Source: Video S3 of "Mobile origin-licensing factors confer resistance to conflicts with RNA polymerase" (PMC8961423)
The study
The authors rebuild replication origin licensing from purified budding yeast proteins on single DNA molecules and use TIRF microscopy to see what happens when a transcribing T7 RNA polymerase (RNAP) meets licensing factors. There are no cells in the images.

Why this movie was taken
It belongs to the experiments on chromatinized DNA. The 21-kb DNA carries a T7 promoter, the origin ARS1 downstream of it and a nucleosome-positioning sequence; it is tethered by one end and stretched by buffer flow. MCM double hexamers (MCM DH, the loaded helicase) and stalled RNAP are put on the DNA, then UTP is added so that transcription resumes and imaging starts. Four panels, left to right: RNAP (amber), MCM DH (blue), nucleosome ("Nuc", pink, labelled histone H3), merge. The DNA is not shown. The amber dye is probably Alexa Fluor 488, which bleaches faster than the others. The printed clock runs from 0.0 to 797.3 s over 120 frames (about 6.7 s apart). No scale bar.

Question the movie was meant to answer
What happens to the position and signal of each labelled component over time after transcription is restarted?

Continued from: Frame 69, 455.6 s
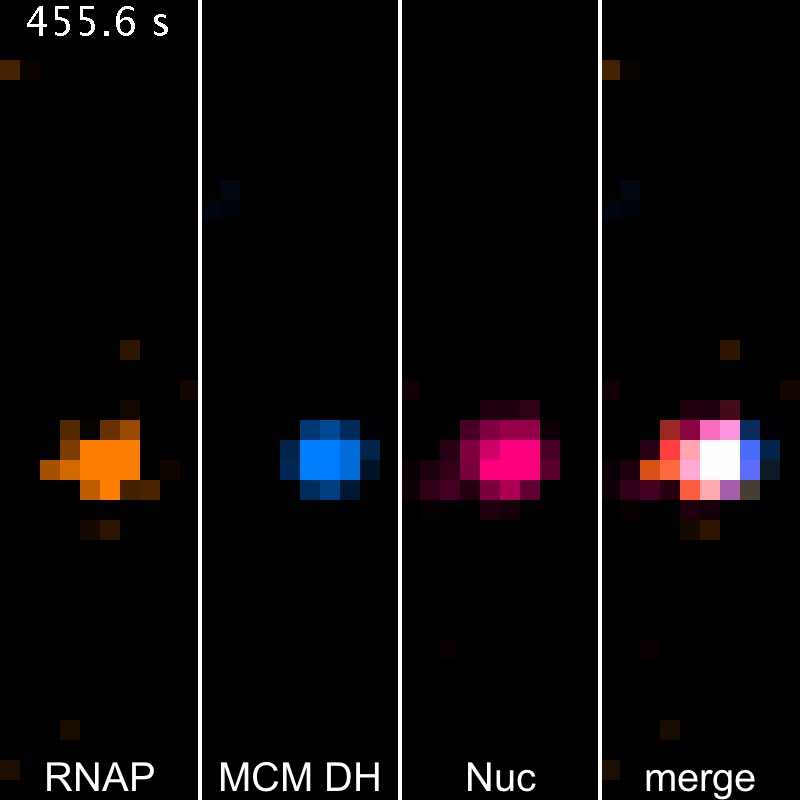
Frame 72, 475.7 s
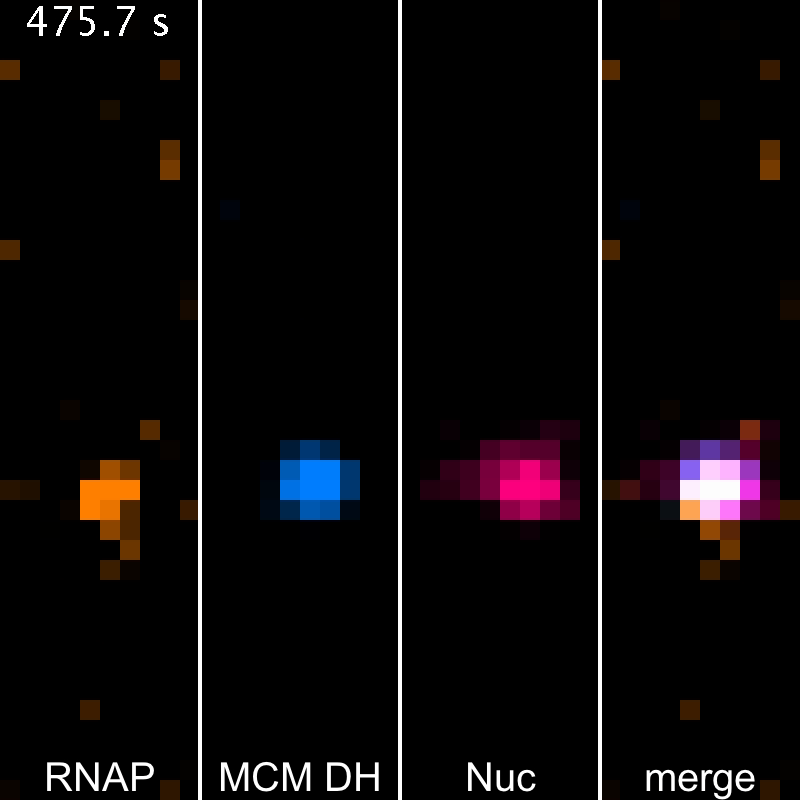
RNAP, the MCM double hexamer and the nucleosome may be starting to move downstream again after more than 200 s of near-standstill. MCM and H3 hold their place until 462.3 s, then advance together in each of the next two frames, by about one camera pixel in total. That is larger than the sub-pixel jitter of the stall, and RNAP shifts the same way. If the advance lasts, the polymerase was paused rather than permanently inactivated, and the group was not irreversibly stuck to the surface. DNA fluctuation could still cause so short a run, and the fixed MCM-channel signal is now too faint to be a firm reference.

MCM and H3 shift sideways in opposite directions but stay overlapped along the DNA, more like sway or localization noise than separation. RNAP's faint downstream tail at 475.7 s is too brief to suggest bypass. The H3 core looks a little smaller in that frame, but this does not establish histone loss, and MCM remains bright.

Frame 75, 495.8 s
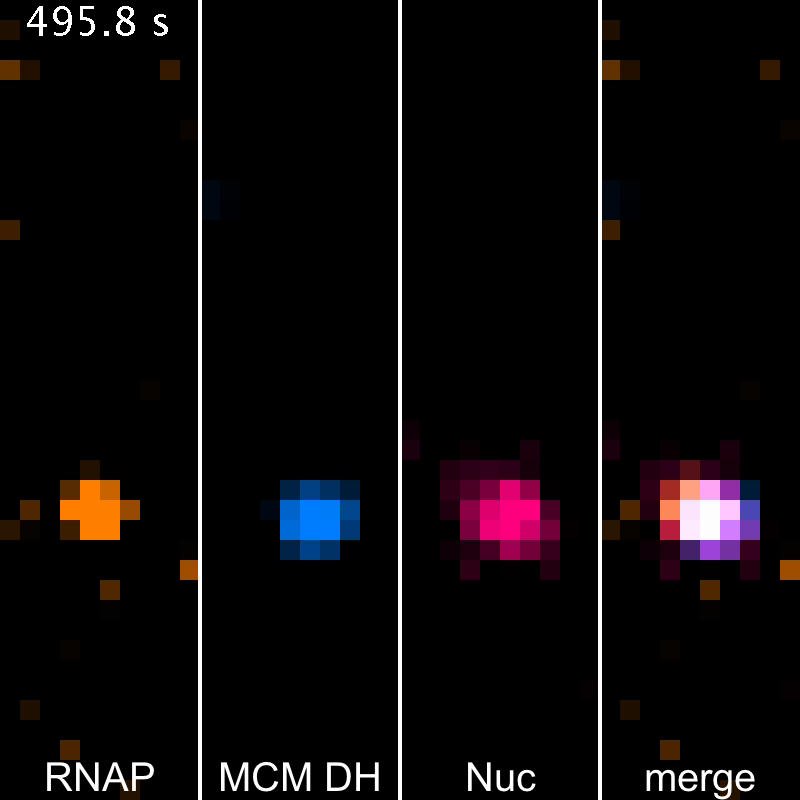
RNAP, the MCM double hexamer and the nucleosome are now clearly travelling downstream again, so the stall of more than 200 s was a long pause rather than permanent arrest. MCM and H3 advance together by similar small steps in every frame, adding roughly one and a half camera pixels to the earlier advance. The faint MCM-channel signal nearby is visible again and does not follow downstream, which makes stage drift unlikely.

RNAP is weak at 482.4 s, then returns brightly and ends over the upstream side of the group, as expected if it pushes from behind, although this offset is below firm resolution. Its downstream tail has gone, so bypass remains unsupported. The polymerase probably escaped a paused state, or histone–DNA contacts or surface adhesion gave way; the frames cannot distinguish these.

H3 regains a broad, strong core and MCM stays bright, so neither the pause nor the restart has visibly evicted either roadblock.

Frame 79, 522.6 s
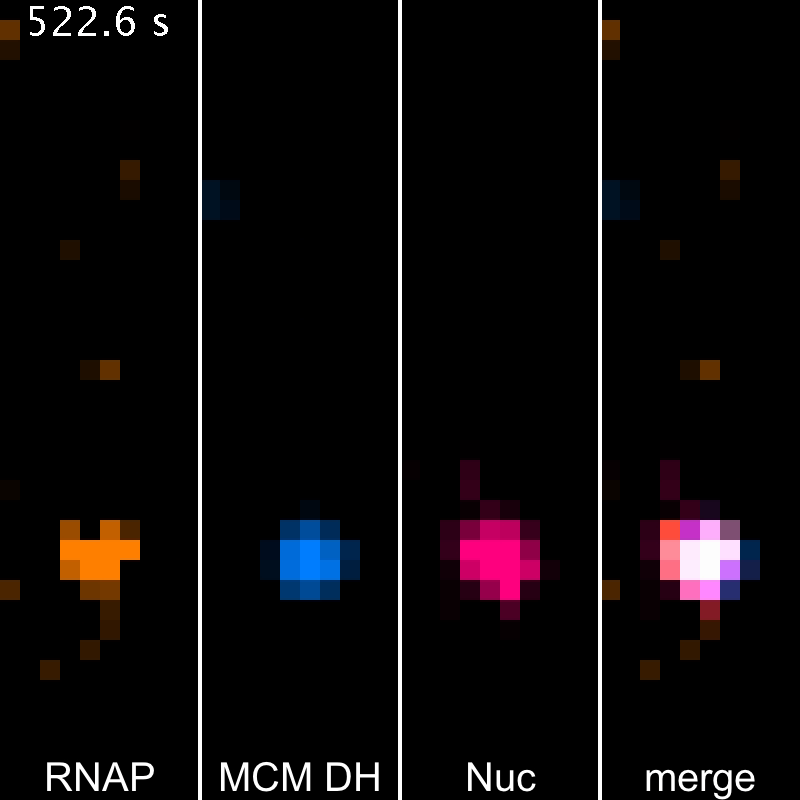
RNAP, the MCM double hexamer and the nucleosome keep travelling downstream together, now without a resolvable pause. MCM and H3 advance by about half a camera pixel in every frame, roughly two pixels over these 27 s, while the faint MCM-channel signal nearby shows no matching advance. The run has lasted more than 50 s since restart. Release of surface adhesion alone would more likely give a quick jump to a new resting position, so this sustained pace favours ongoing transcription, although adhesion could still have contributed to the stall.

RNAP is weaker at 502 s, broad and bright at 516 s, then patchy again, but it advances with the group. The faint specks beyond it at 522.6 s are too weak to suggest bypass.

H3 and MCM keep strong cores as they move. Faint H3-channel signal upstream at 516 and 522.6 s could be histone left behind, but it changes position and the main H3 signal does not fall, so background is likelier.

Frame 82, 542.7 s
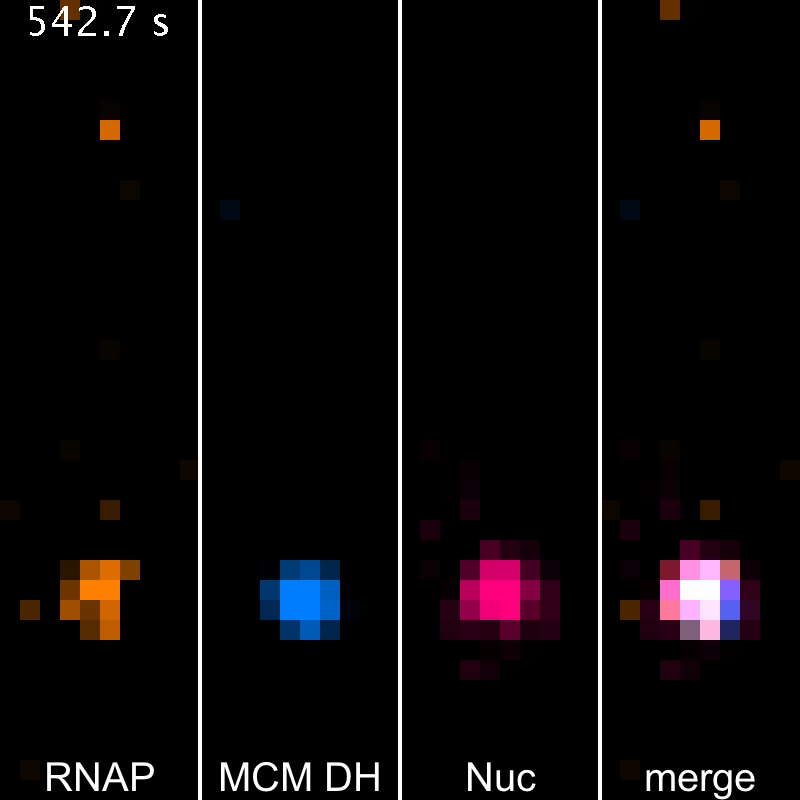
RNAP, the MCM double hexamer and the nucleosome are still moving downstream as one group, about 80 s after the restart, as expected if the polymerase is transcribing steadily behind both roadblocks. MCM and H3 advance together in every frame, by roughly two camera pixels over these 20 s. That is at least as fast as the previous run, so the push shows no sign of slowing. The faint MCM-channel signal nearby does not keep pace, although it is now almost too dim to serve as a reference.

RNAP is broad at 529 s and smaller at 536 s, but stays over the group without leading it, so bypass remains unsupported.

MCM stays compact and bright, as expected for a ring still held on DNA. H3's brightest core is smaller at 542.7 s, which is within its earlier flicker. Faint upstream H3 signal recurs in roughly the same area but is absent at 529 s; a histone left behind is possible, though background remains likelier.

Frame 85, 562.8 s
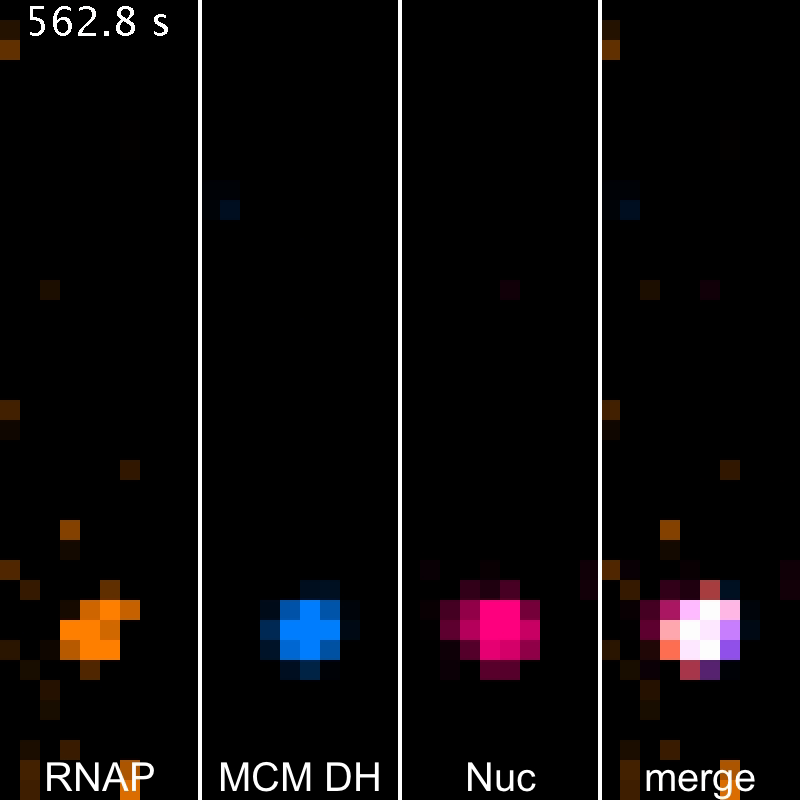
RNAP, the MCM double hexamer and the nucleosome are still travelling downstream together, about 100 s after the restart, so the polymerase is probably still transcribing behind both roadblocks. MCM and H3 advance in every frame, by roughly one and a half camera pixels over these 20 s. That is perhaps slightly slower than the previous run, but the difference is within localization error. The faint MCM-channel signal nearby is visible and keeps its place along the DNA direction, which again argues against stage drift.

RNAP shrinks to a compact signal at 556 s and broadens by 563 s, always over the group, so its flicker does not track the movement. The scattered RNAP-channel specks at 563 s fit background rather than additional polymerases.

H3's bright core is broad again after 542.7 s, so that dip was not histone loss. The faint upstream H3 signal vanishes, returns elsewhere and is nearly gone at 563 s, which further weakens the idea of a histone left behind. MCM also persists with a strong core, consistent with a ring still held on the DNA.

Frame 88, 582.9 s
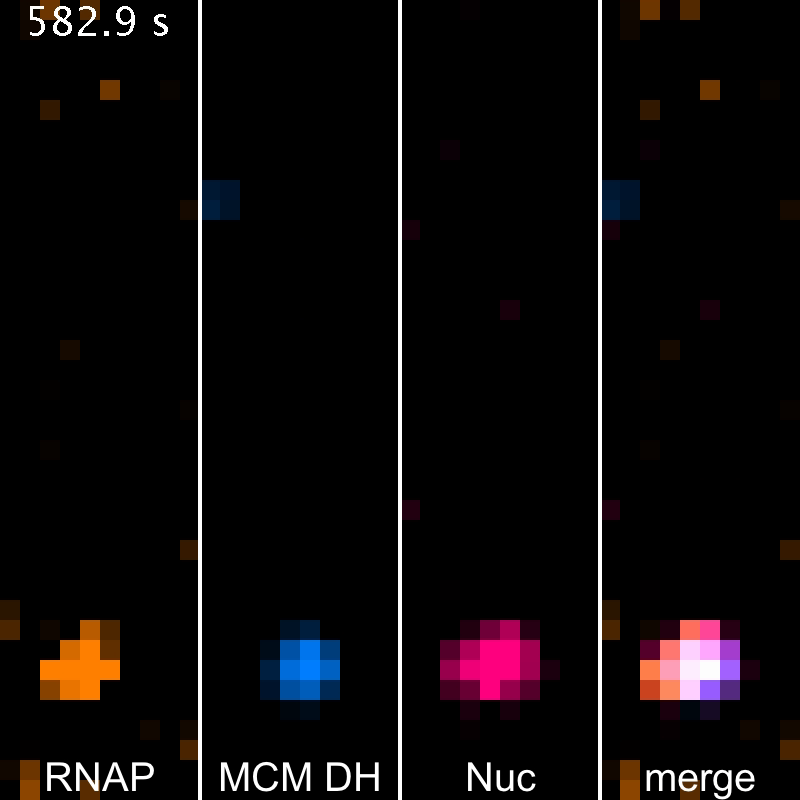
RNAP, the MCM double hexamer and the nucleosome keep travelling downstream together, now about 120 s after the restart, as expected if one polymerase is still transcribing behind both roadblocks. MCM and H3 advance in every frame, by nearly two camera pixels over these 20 s. The last step looks largest, but a single step cannot show acceleration. The long run without a visible reversal is hard to explain by passive sliding, which would wander both ways. The faint MCM-channel signal nearby does not follow.

RNAP stays with the group. A speck ahead of it at 569 s fades without advancing, so it is not evidence of bypass. By 583 s RNAP lies to one side of MCM, across the DNA rather than along it, which says nothing about their order.

H3 still has a strong core and no lasting trail upstream, so histones are still being carried. MCM's core looks dimmer at 583 s; flicker or bleaching is possible, but one frame cannot show loss of a hexamer.

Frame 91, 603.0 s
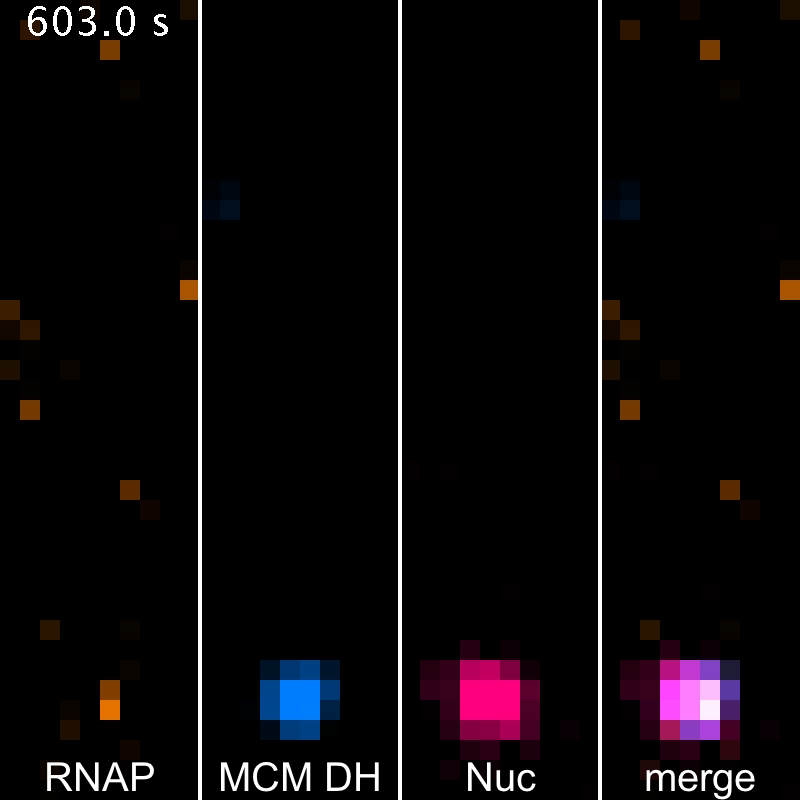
RNAP is probably still pushing the MCM double hexamer and the nucleosome downstream, although its own signal is now failing. MCM and H3 advance together in every frame, so the pace since the restart is essentially unchanged. The faint MCM-channel signal nearby fades out, then reappears in its old place without following.

RNAP falls within one frame from broad and bright to a small speck at 589.6 s, cannot be seen at 596.3 s, and returns as another small speck over the group at 603 s. Both specks stand clearly above the background of their own frames, so some labelled polymerase is probably still there at 603 s. The roadblocks keep moving through this gap, which suggests that a polymerase is still working but dark or too dim to detect, through blinking or partial bleaching. Its loss, with MCM and the histones drifting on alone, fits the sustained one-way motion less well.

MCM partly recovers from the dimming at 583 s, so that frame was mostly flicker rather than loss of a hexamer. H3 also stays strong, with no sign of eviction.

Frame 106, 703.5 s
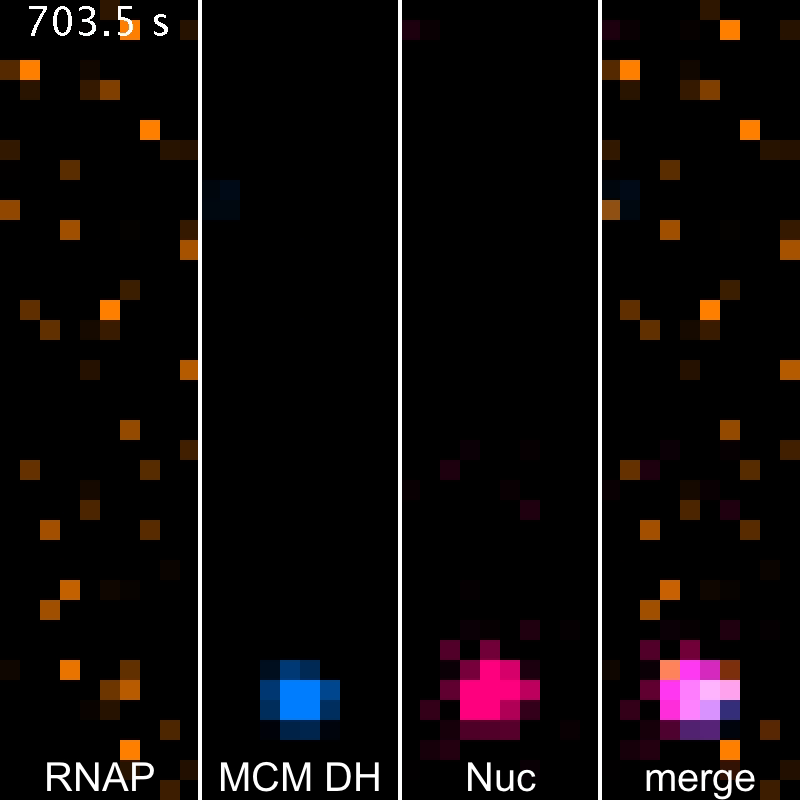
The MCM double hexamer and the nucleosome have stopped abruptly, and RNAP can no longer be detected with them. After the steady run to 603 s, MCM holds the same place along the DNA for 100 s, and H3 lies with it in every frame but one. RNAP-channel signal at the group is never clearly above background from 609.7 s on; the few specks there at 703.5 s match the speckle now filling that channel.

The last RNAP signal and the last forward step fall in the same frame, unlike the earlier long pause, when RNAP kept reappearing. Three other molecules filmed in the same study lose their RNAP signal after nearly the same distance from the start, and in one of them MCM also stays behind at that point. The polymerase has therefore probably reached the end of the template and run off or been released there, leaving its roadblocks behind. Bleaching just before arrival would look the same.

H3 goes almost completely dark at 609.7 s, the first frame of the halt, while MCM does not change, and is back at full strength and in the same place at 616 s. This is probably dye blinking or a brief excursion of the label, since evicted histones would not be expected to return; it also suggests that only one or a few dyes mark this nucleosome. Otherwise MCM and H3 keep strong cores, so both outlast the visible polymerase. Their stillness argues against passive sliding as the source of the earlier travel, although a DNA end or surface adhesion could be holding them.

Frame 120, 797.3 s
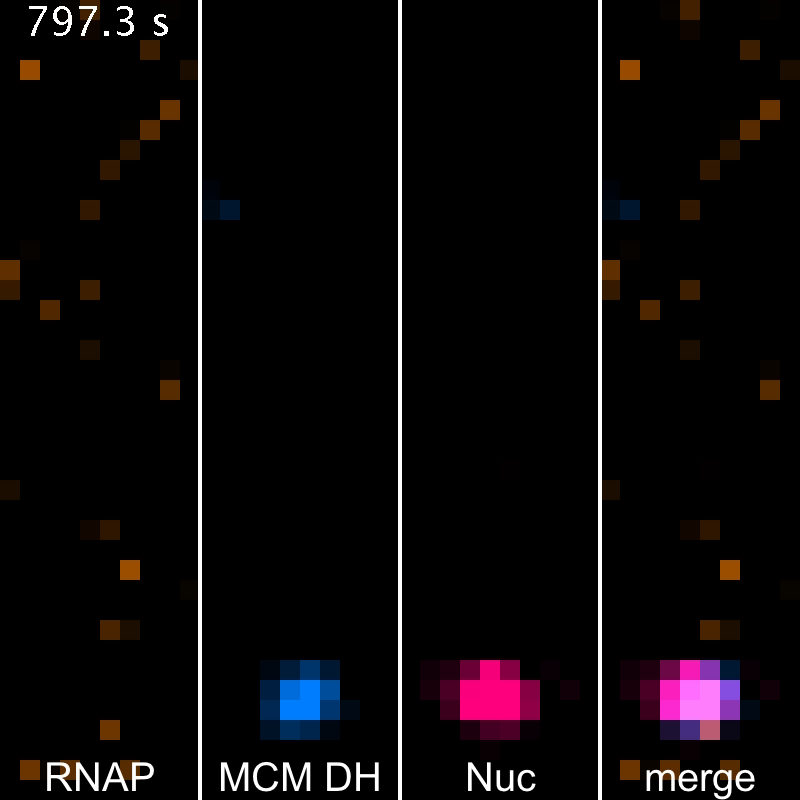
The MCM double hexamer and the nucleosome stay together where they stopped, and no RNAP signal returns to them. MCM and H3 hold the same place for another 94 s with only tiny jitter, and isolated RNAP-channel specks nearby never persist. RNAP has most likely left at the end of the template, where its last signal and the group's last step coincided; a bleached polymerase still bound there cannot be excluded. MCM's sideways jitter is about a third of that in the earlier long pause, as expected if the group now sits near a DNA attachment or on the surface.

No RNAP-channel signal persists over the bright H3 spot now that RNAP has gone. Constant bleed-through is therefore a poor explanation for the weak signal seen at the nucleosome early on, and a second labelled polymerase there remains possible.

H3 ends the movie as bright as before its one dark frame. MCM has faded slowly since its single lasting drop at 314.9 s, as bleaching would do, but still has a clear core. Across the whole record, RNAP most likely pushed MCM into the nucleosome and then moved both downstream, with one long pause, without visibly ejecting the helicase or evicting H3. Whether MCM kept both hexamers and the histones travelled as an intact, wrapped octamer cannot be told from these labels.

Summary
T7 RNAP is a motor powered by nucleotide addition. The MCM double hexamer and the nucleosome lie ahead of it as roadblocks. At 0 s the three sit separately, in that order. RNAP closes on MCM by about 67–74 s, and MCM starts to move only then, from about 75 s. Both advance while the H3-labelled nucleosome stays almost still, until all three coincide at about 147–154 s. From about 161 s the nucleosome moves too, and the group travels steadily downstream until about 245 s. It then stands still until about 462 s, with RNAP repeatedly visible, before moving steadily again to about 603 s. During the pause, at 314.9 s, MCM loses about a quarter of its signal for good. RNAP fades from 589.6 s and is last detected at 603 s, just as the group stops; MCM and H3 stay there until 797 s. H3 is dark for a single frame at 609.7 s and returns. The likeliest mechanism is that RNAP pushes MCM, which stays around the DNA, and MCM or the pair pushes the histones to the end of the template. Whether the octamer stays wrapped is unknown.

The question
The movie answers clearly for the positions of MCM and H3, and partly for RNAP. MCM moves downstream first (about 75–154 s). It then moves with H3 (about 161–245 s and 462–603 s), with one long pause between the two runs and a final halt. H3 shows no lasting loss, so eviction is not seen. MCM is never lost from the group, but its one lasting drop means that loss of part of it is not excluded; bleaching of one of several dyes is likelier. The frames at 0, 180.9, 355.1, 542.7 and 797.3 s show these stages. RNAP flickers but travels with the group until about 603 s. Three other movies of the study lose RNAP after nearly the same distance, so run-off or release at the template's end is likelier than chance bleaching. Its position behind MCM is supported early but unresolved after the signals merge. This is one molecule, without visible DNA or a no-UTP control, so RNAP-driven pushing is inferred.

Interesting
1. The three runs, with MCM alone and then with MCM and histones, have average speeds within about 15% of one another. In another movie of the study, an RNAP that has passed ORC and travels alone is only slightly faster. The added nucleosome may therefore cost the motor little once it is sliding. Sure of the pace, less of the cause. Test: compare speeds on many DNAs with and without nucleosomes, at several UTP levels.

2. The group restarts after more than 200 s of standstill with RNAP visible. Three other RNAPs in the study pass the corresponding place without such a stop, so an obligatory sequence barrier is unlikely, and a sideways shift of the group at 355 s argues against firm adhesion. A reversible stall against the roadblocks, or a rare polymerase pause, fits best. Sure of the pause, unsure of its cause. Test: map pause sites across molecules and vary the nucleotide level and the number of roadblocks.

3. MCM dims in one lasting step at 314.9 s while H3 does not, and travel later resumes. This could be one bleached dye or loss of part of the helicase; a hexamer lost from an equally labelled pair should halve the signal. Low confidence in hexamer loss. Test: count dyes by step bleaching, label the two hexamers differently, and compare with MCM standing on DNA without RNAP.

4. MCM and H3 stay at the final position for nearly 200 s after RNAP disappears. In bulk work T7 RNAP pushes MCM off the free ends of linear DNA (reviewed in PMC5007759), so something probably blocks this end, such as a surface attachment. Moderate confidence in the site, low in what holds them. Test: stain the DNA, use a more stable RNAP dye, and label H2B as well as H3 to check octamer integrity.

